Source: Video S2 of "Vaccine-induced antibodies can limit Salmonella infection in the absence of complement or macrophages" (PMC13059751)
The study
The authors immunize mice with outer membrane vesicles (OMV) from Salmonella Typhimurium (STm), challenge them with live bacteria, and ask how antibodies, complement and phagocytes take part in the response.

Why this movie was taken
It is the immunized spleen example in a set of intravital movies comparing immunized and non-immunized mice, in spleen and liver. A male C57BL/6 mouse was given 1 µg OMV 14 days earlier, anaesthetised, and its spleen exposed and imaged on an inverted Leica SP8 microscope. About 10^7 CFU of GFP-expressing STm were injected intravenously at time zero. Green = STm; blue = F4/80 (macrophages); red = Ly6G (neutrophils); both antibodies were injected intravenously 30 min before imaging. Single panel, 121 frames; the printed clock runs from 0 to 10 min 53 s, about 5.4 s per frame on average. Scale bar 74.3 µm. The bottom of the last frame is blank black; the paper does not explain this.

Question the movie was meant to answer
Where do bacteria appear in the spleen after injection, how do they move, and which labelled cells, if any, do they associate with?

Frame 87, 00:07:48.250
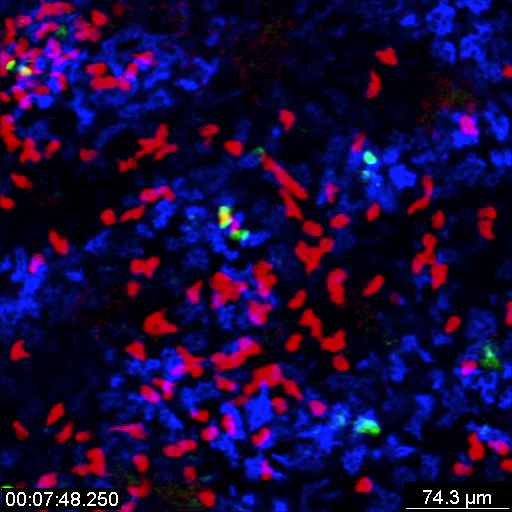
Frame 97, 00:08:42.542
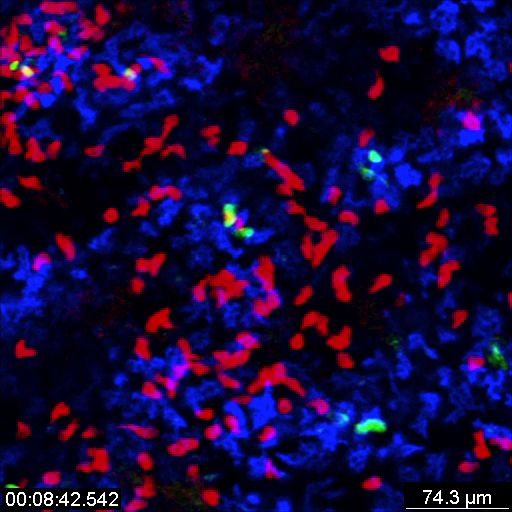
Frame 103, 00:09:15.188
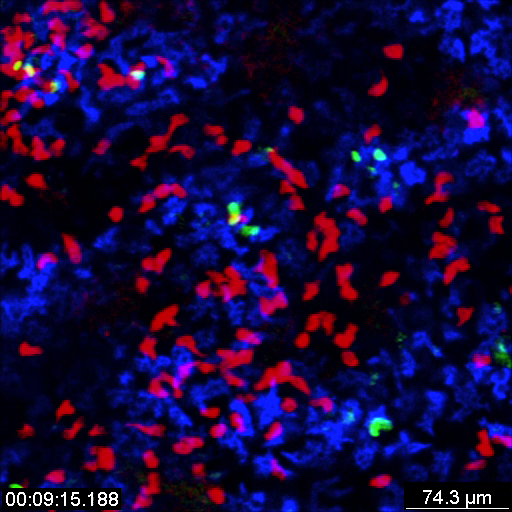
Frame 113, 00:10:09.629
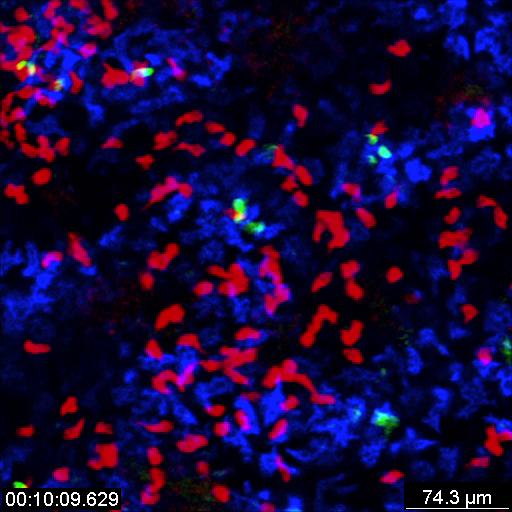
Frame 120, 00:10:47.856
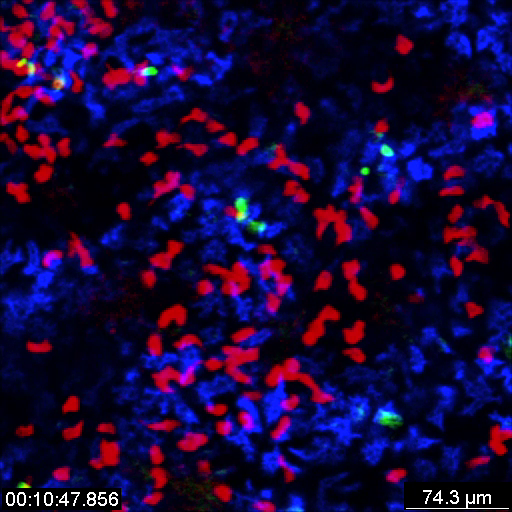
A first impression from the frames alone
Two separate bacterial deposits loosen in the same minute. Both deposits held for minutes. From about 8:42 to 9:26 the dim deposit swells and sheds a GFP body, while the lower deposit curls, swings out a tail and loses it. Coincidence is possible. A shared cause is more interesting: a change in local flow or pressure, a shift in focus, or bonds with a common lifetime, such as cleavage of surface complement or weak antibody links on bacteria not yet engulfed. Shedding from sites that looked captured means 'static' cannot be read as 'ingested'.

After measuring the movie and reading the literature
Bacteria come and go at occupied spleen sites
In one vaccinated mouse spleen, two of seven spots holding bacteria gained extra bright material and then lost a piece about half a minute apart, which is no closer in time than chance allows.

The two events are real, but "two long-held deposits loosen together" misdescribes them. Of seven measured sites, two shed a body abruptly in frames 97-111, two fade slowly and three keep their area. At the upper site GFP spreads beside a dim body at 8:42, rounds up, leaves by frame 103 and later rests beside a neutrophil. About 183 µm away, the lower deposit bends, extends a tail and loses it at 9:42-9:59.

What a single optical section cannot show is whether bacteria arrived, left, or moved through the slice; ingestion and bond chemistry are untested.

The GFP budget changes the meaning. The lower deposit was steady for five minutes, then jumped from 246 to 338 px in one frame at 7:21 and gained another 95 px at frame 104. After the tail left, GFP was 57-60, against 53-55 at the start and 90-91 at peak. At the upper site, GFP outside the two residents rose from 6 to 28 units while the dim body lost about 3. Most of the departing material had not been visible there. I favour brief visitors at occupied sites (about 50%), ahead of clumps tilting through the slice (25%). Against me, the lower tail moves continuously with its deposit, and saturation limits the sums.

Synchrony is weak: separations are about 30 s apart, first disturbances 80 s. Two random late events fall that close 25% of the time. A third departure follows at the upper site at 113-120.

Tissue motion is the shared cause that survives (20%). The field creeps from frame 91 to 109, and upper swelling starts at the 97 step. Earlier steps also accompanied GFP gains, at the upper-left pair (30-31) and the upper dim body (36-38), and the upper-left pair changes again at 97, 98 and 102. However, none of seven earlier steps was followed by shedding at these sites, and the jump at 82 came while the tissue was still. Focus is less likely; local correlation stays at 0.987-0.993.

One bacterium leaves after about 3.8 min in the non-immunized spleen, and one in immunized liver moves to a neighbouring F4/80 cell. These are single checked examples, and no paired event was found elsewhere.

The caution that static is not ingested is fair, since the authors count three minutes of stillness as capture; Fig. 2 reports adhesion and speed, not release. Attachment and detachment in vivo is known, for example for Borrelia. This adds an ordinary example in another organ.

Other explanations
(1) Hidden parts of existing clumps tilting or wriggling through the slice: about 25%. For: one optical section; ragged dimming edges; the rod dims before its jump; the tail fades nearly in place at 110-112. Against: the upper body is followed laterally in plane for over 10 frames.
(2) Shared tissue shift, moving material mechanically or into view: about 20%. For: after a quiet spell (about 0.1-0.6 px per 3 frames, 64-88) tissue creeps at mostly 1-2.6 px per 3 frames in 91-109, with steps at 91, 97, 98, 102; upper swelling starts at the 97 step, and the lower +95 px comes two frames after the 102 step. Earlier steps also came with GFP gains: upper-left pair appears at 30-31 and the upper dim area rises 118 to 153 px near 36-38. Frame-to-frame change at the upper-left pair also rises at 97, 98 and 102 (0.25-0.28), and a new body is present there at frame 97; residual misregistration may explain the change values. Against: 0 of 7 earlier steps (30, 31, 36, 38, 41, 42, 61) were followed by a separation at these sites; the jump at 82 fell in a quiet period; strain is not unusual.
(3) Whole-field focus shift: about 4%; correlation and sharpness flat, but small axial shifts could escape this test.
(4) Common bond lifetime, complement cleavage or weak antibody links: about 1%; untested, and most of the shed GFP was not visibly present for minutes.

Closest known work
Opened: PMC2542414 (passages), intravital Borrelia in mouse microvessels: attachment-detachment cycles, dragging and stationary adhesion are distinct. Same: blood-borne bacteria attach and detach in vivo. Different: endothelium, spirochete, contacts of seconds, no vaccine, no spleen. Opened: PMC13059751 (source), which reports capture fraction and speed, not release. Abstract or opening only: PMC2408724 (adhesion to and escape from vessels), PMC13722319 (review, Kupffer capture under flow), PMC6783440 (fungal capture and later internalization as separate steps). What is left as new is only an example in splenic F4/80 regions of an immunized mouse; no search returned paired release there.

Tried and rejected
Focus jump: no drop in local correlation or sharpness. Repeated or spliced frames: no zero-difference frame. Tracking census, held 3 min or more and later lost in the interior: S2 2 of 10, S1 2 of 15, S4 9 of 43, S3 19 of 30. In S2 one loss (frame 75) lies at the central deposit, where area did not fall, so it is probably a tracking merge; the other (114) is the residual upper dim body. It also flagged area drops at 99, 102 (upper) and 108 (lower), so it finds events seen by eye. Only 1 loss in S1 and 1 in S4 were checked by eye; the rest are unverified and no release rate is claimed. The S3 losses cluster at 91-102, where consecutive-frame correlation falls to 0.49, so they are rejected as probable motion artefact. The timing null is simple and uniform.

